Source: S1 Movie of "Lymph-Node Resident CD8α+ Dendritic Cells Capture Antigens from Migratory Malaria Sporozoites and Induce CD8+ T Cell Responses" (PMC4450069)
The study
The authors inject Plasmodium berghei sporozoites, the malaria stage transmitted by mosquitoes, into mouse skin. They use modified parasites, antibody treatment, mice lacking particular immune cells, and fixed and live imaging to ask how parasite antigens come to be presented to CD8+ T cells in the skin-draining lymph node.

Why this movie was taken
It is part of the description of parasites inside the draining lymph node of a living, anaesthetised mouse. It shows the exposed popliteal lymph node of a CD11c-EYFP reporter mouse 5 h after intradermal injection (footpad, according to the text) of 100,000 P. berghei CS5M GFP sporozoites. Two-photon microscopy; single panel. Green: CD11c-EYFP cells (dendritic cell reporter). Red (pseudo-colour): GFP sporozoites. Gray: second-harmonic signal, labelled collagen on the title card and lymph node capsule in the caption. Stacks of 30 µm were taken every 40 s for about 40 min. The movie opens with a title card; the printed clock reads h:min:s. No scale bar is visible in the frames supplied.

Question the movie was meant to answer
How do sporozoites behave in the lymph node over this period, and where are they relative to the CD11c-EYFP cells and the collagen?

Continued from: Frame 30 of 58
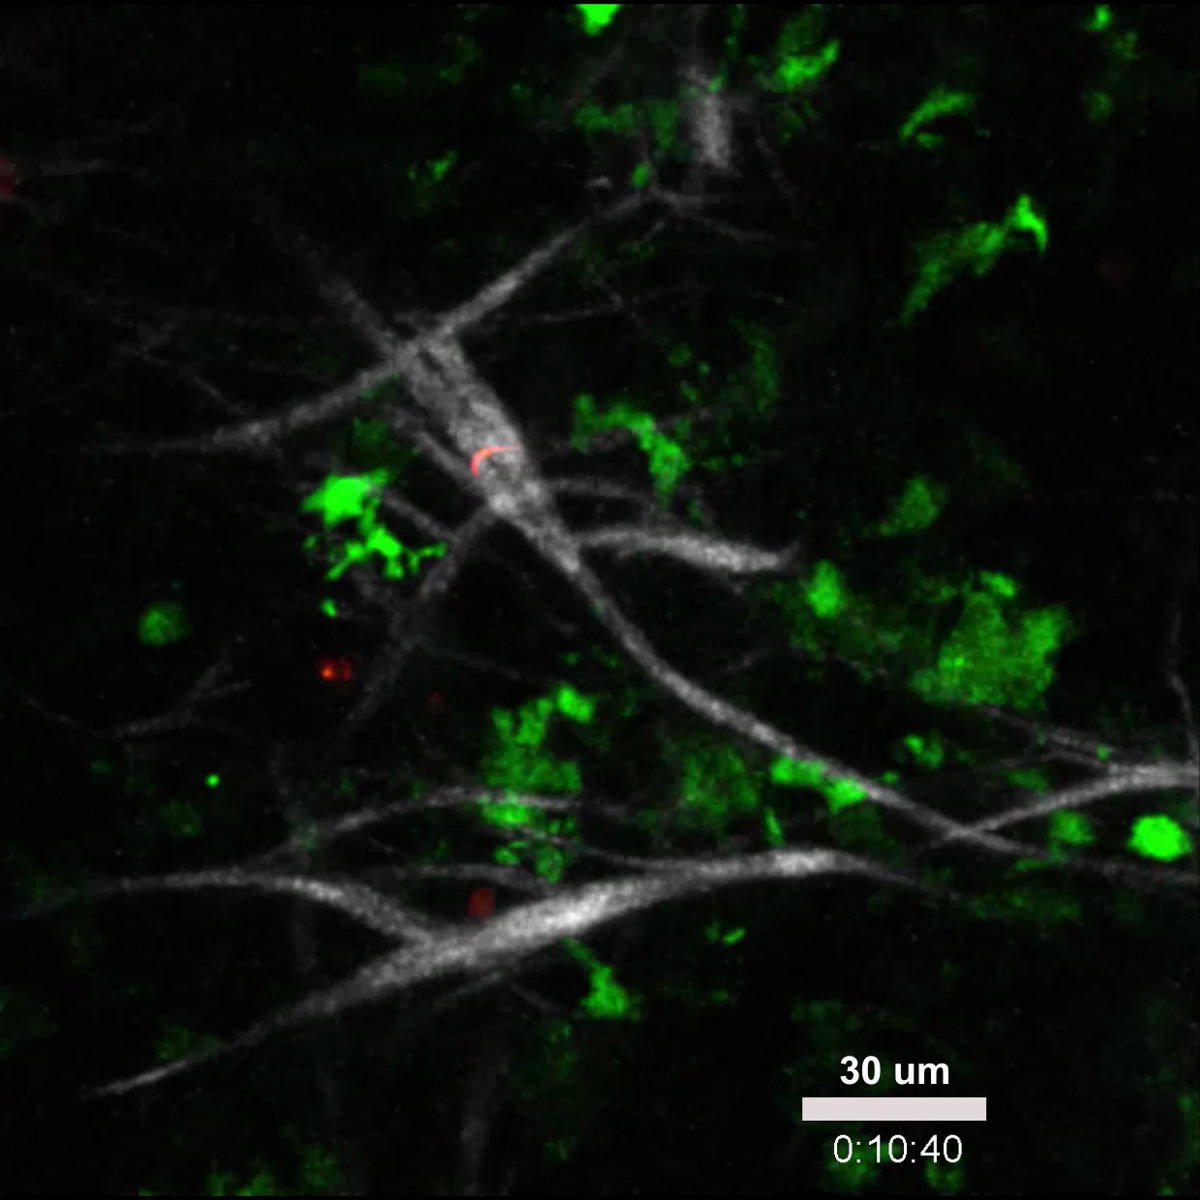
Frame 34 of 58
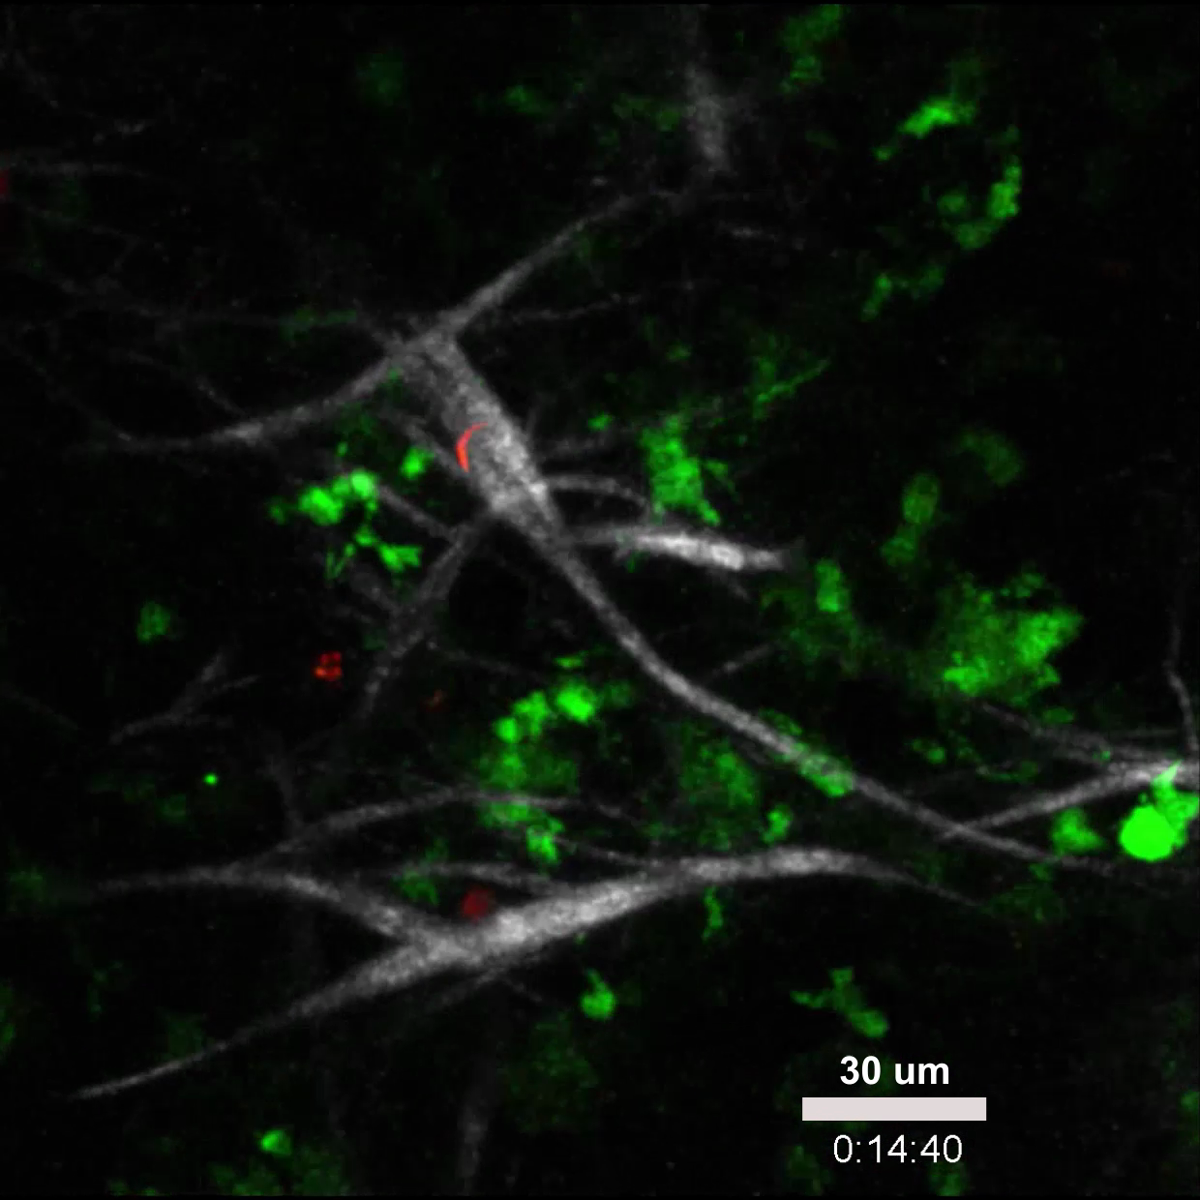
The sporozoite lets go of its hook and slips back to the edge of the collagen bundle, so it is still shuttling around one site. The hook opens within 40 s, becomes a nearly straight rod by 12:40 that kinks slightly at 13:20, and is a crescent again at 14:40, only about 3–4 µm from where the interval began, while the collagen stays nearly in register. This repeated bending and straightening fits a live parasite held at a local attachment or obstacle. Rolling of its naturally curved body could explain part of the shape change.

The neighbouring branched CD11c-EYFP cell extends an arm toward it by 12:40–13:20, ending 5–6 µm away. By 14:40 the cell resolves into separate rounded bodies, the nearest about 4 µm away, closer than in the last few notes but without visible contact. Random probing explains this as well as detection of the parasite.

The puncta again rearrange in place, and the EYFP-channel overlap noted earlier has gone, weakening the case for uptake by a CD11c-EYFP cell.

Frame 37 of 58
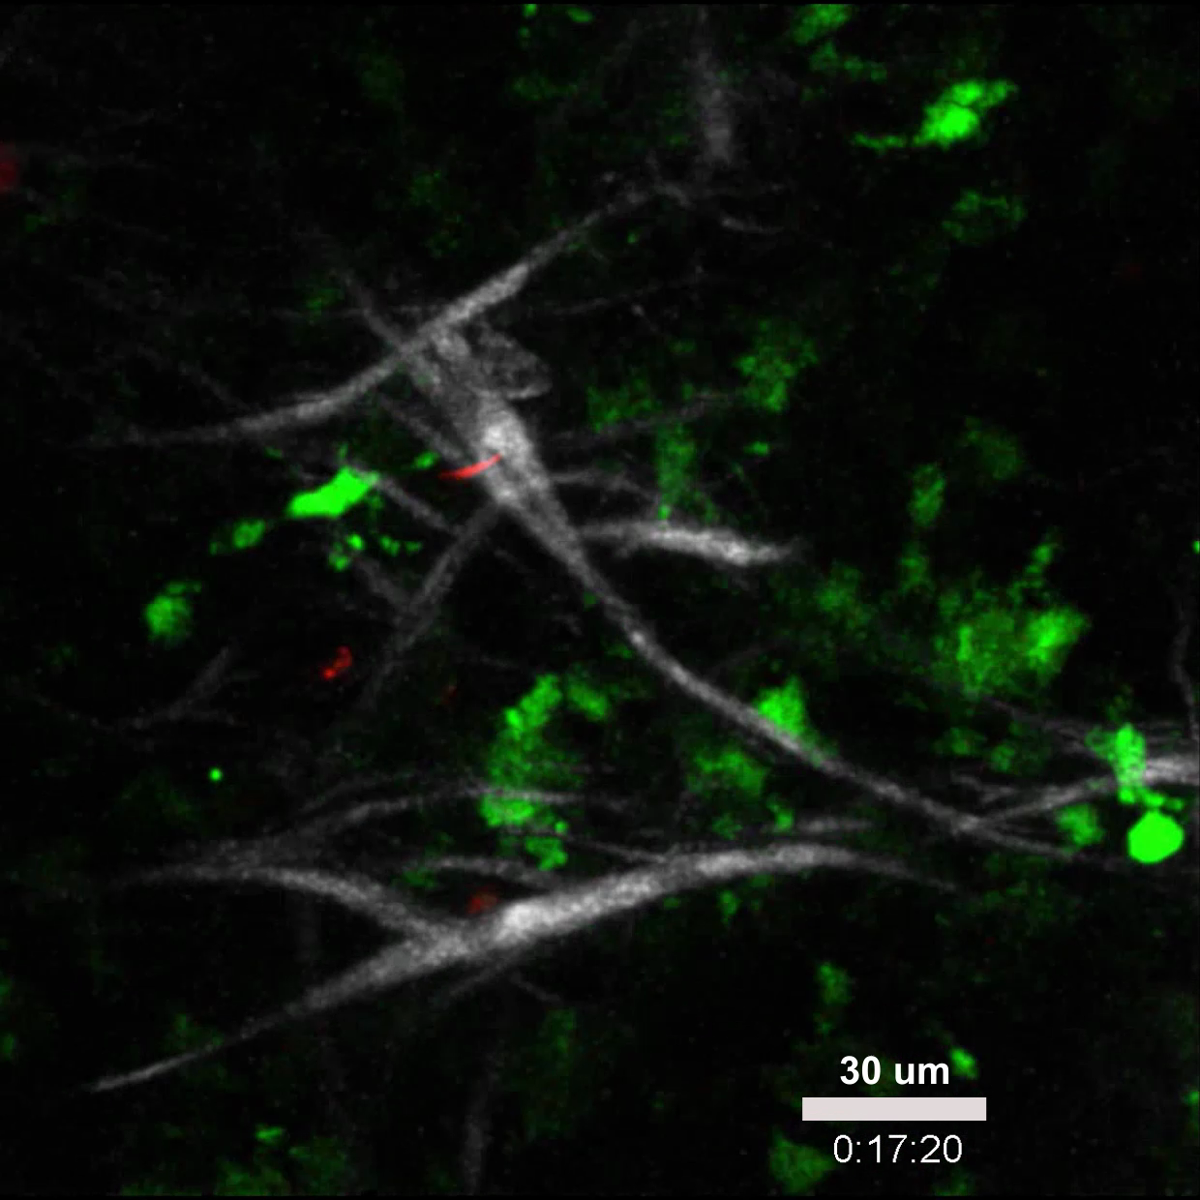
The sporozoite makes its largest excursion for several minutes and then returns, which strengthens the reading that it shuttles over a single attachment point. By 15:20 its crescent has opened into a diagonal, slightly kinked rod. By 16:40 it has slid 8–9 µm, about a body length, until nearly all of it is off the collagen bundle; within 40 s it is back by about 6 µm, lying crosswise with one end over the bundle. The tissue itself shifts by about 1 µm between these two stacks and a lens-shaped loop appears on the bundle in the second only, so that outline is less certain, but the return is much larger than the shift. Through all of this some part of its body stays near the same spot at the bundle's edge, as in patch gliding, although a narrow gap it threads through would look similar. The return averages at least 0.16 µm/s, well below skin gliding, although a longer path between stacks would be missed.

The excursion takes it toward the branched CD11c-EYFP cell, within about 5 µm of its main body and 2 µm of a dim EYFP fragment. It withdraws freely while that cell contracts into a compact body, so nothing indicates capture. Other EYFP cells round up or extend arms locally, and the parasite-channel puncta rearrange in place.

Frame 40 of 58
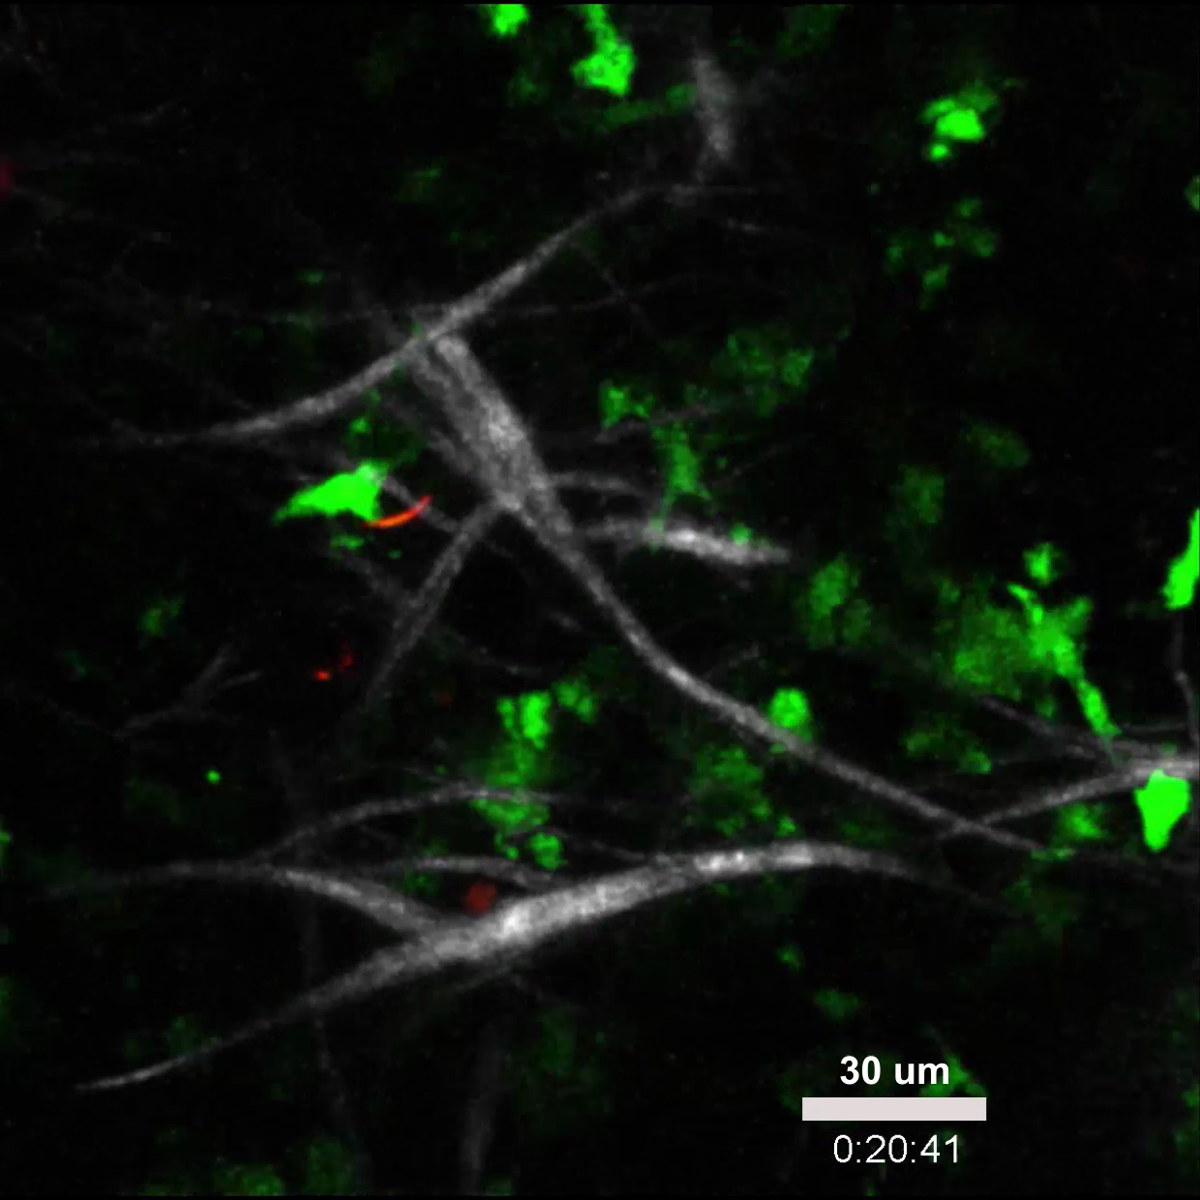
The sporozoite breaks out of its local shuttling and travels lengthwise off the collagen bundle to the branched CD11c-EYFP cell. Its centre moves about 8 µm by 18:40, advances only 2–3 µm over the next 40 s, then moves about 4 µm more by 20:41. At roughly 14 µm this is the largest displacement so far, while the collagen stays nearly in register. Its whole body is now beyond where it lay at 17:20, so my reading of one fixed attachment at the bundle's edge no longer holds; adhesions are probably released and remade, or it has freed itself from an obstacle. Progress along its own curve fits slow, intermittent gliding, although pulling by an unlabelled cell is possible.

The EYFP cell spreads short processes, then compacts with its edge at the parasite's leading end. Contact is possible, but the parasite stays intact and outside the cell's outline. Its added EYFP-channel signal may be GFP bleed-through. Elsewhere, bright EYFP cells elongate or enter the field. The puncta resolve into one bright spot and a fainter arc 4–5 µm away, and the cluster dims, without travelling; material being sorted or broken down inside a phagocyte would fit, as would a change of depth.

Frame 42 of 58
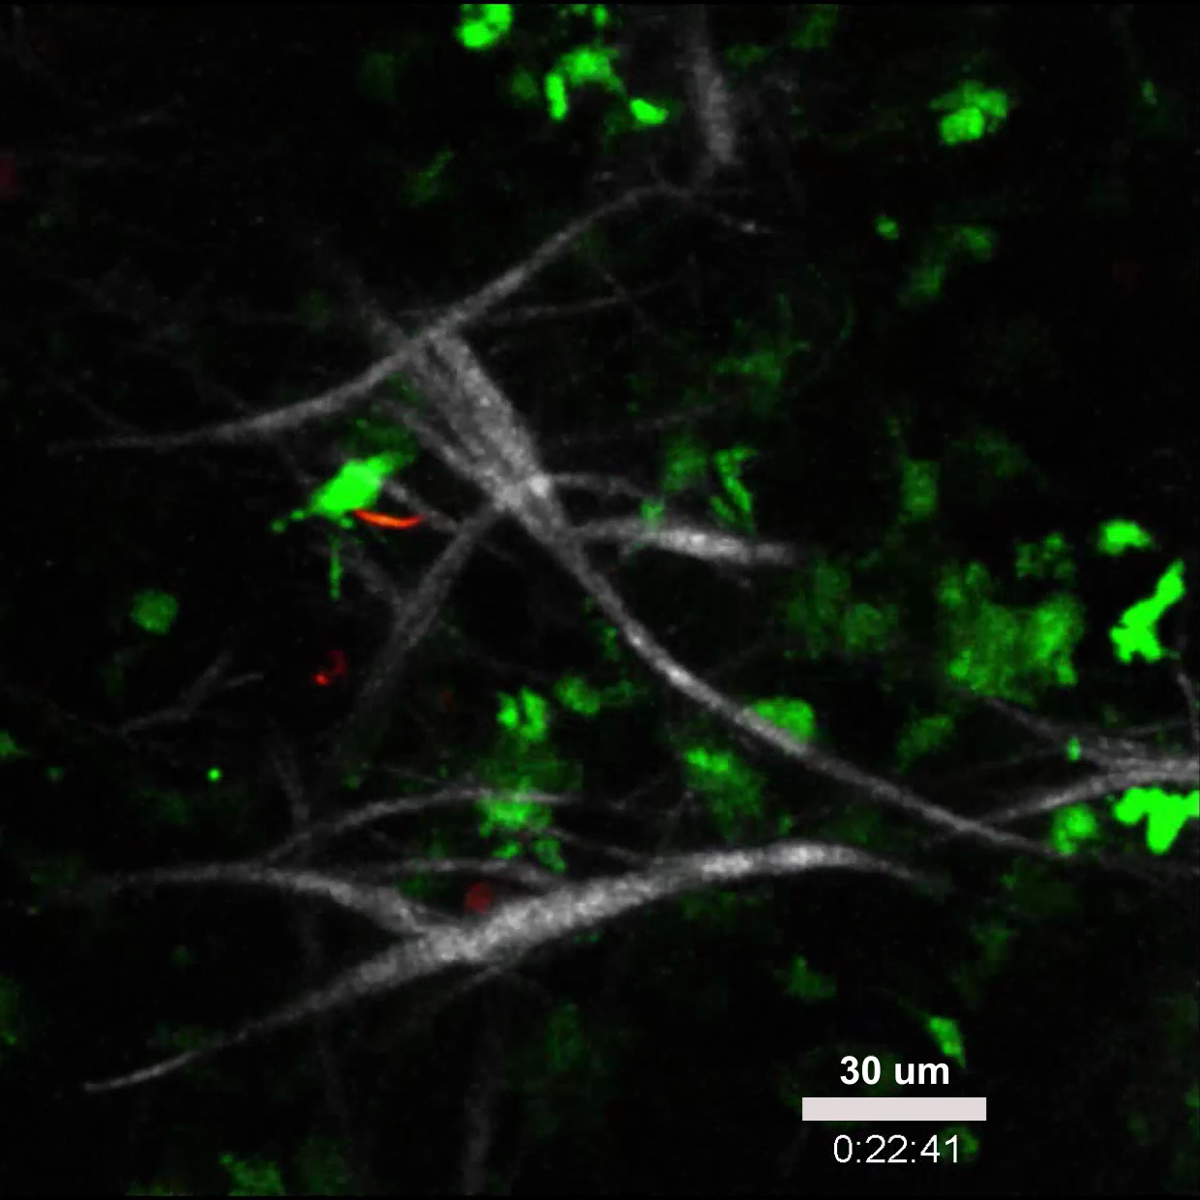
The sporozoite stays beside the CD11c-EYFP cell and pivots there, so its run off the bundle has given way to another local pause. By 21:21 it swings to a steeper oblique angle and its near end lies about 1 µm clear of the cell. By 22:41 it has turned nearly crosswise and that end again meets the cell's lower edge. Its centre shifts only about 1.5 µm and then 2.5 µm, while the collagen stays nearly in register. Turning about one end would fit a new local adhesion, though a hold by the EYFP cell or an unlabelled neighbour could do the same. The gap at 21:21 is too narrow to show that the two really separated, so a lasting touch cannot be excluded; the parasite nevertheless keeps its form and lies outside the cell.

That EYFP cell grows a thin process, but past the parasite rather than around it, as in general probing. Elsewhere, one EYFP cell withdraws a long arm within 40 s and another moves inward from the field edge at several µm/min, showing active host cells. The puncta remain in place.

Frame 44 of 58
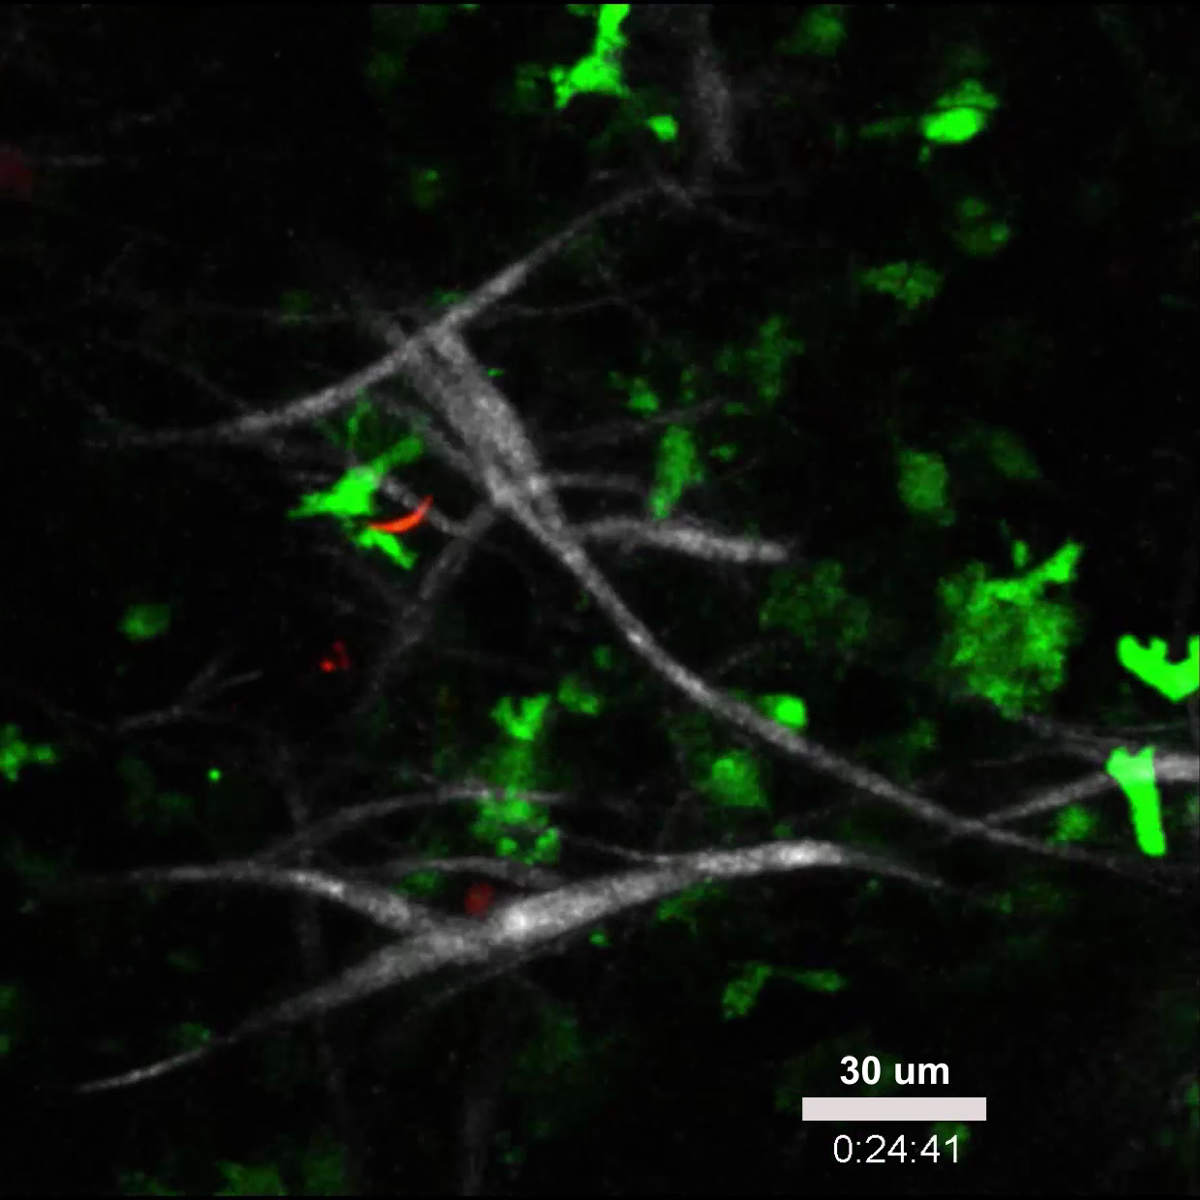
The sporozoite stays paused beside the branched CD11c-EYFP cell, but the cell now flanks it on two sides, making this their closest association so far. The parasite hardly moves until 23:21. By 24:41 it has tilted back to an oblique angle with a deeper crescent, its free end has swung up towards the thin collagen strands, and its centre has shifted by only about 2 µm. This again suits a living parasite flexing about an attachment near the cell, although a push from the cell or rolling could contribute.

The EYFP cell loses its downward process and then sends out several arms, leaving EYFP signal above and below the parasite's near end. This could be a process wrapping around it or one passing at another depth. In another movie from this study, a sporozoite taken up by a CD11c-EYFP cell collapsed into a ball about 4 µm across inside that cell's outline; here the parasite stays about 12 µm long and bright, mostly outside the cell, so uptake is not shown.

Farther away, bright EYFP cells at the node's collagen strands elongate and reshape within 40–80 s without any visible parasite nearby, which favours general probing. The puncta stay put.

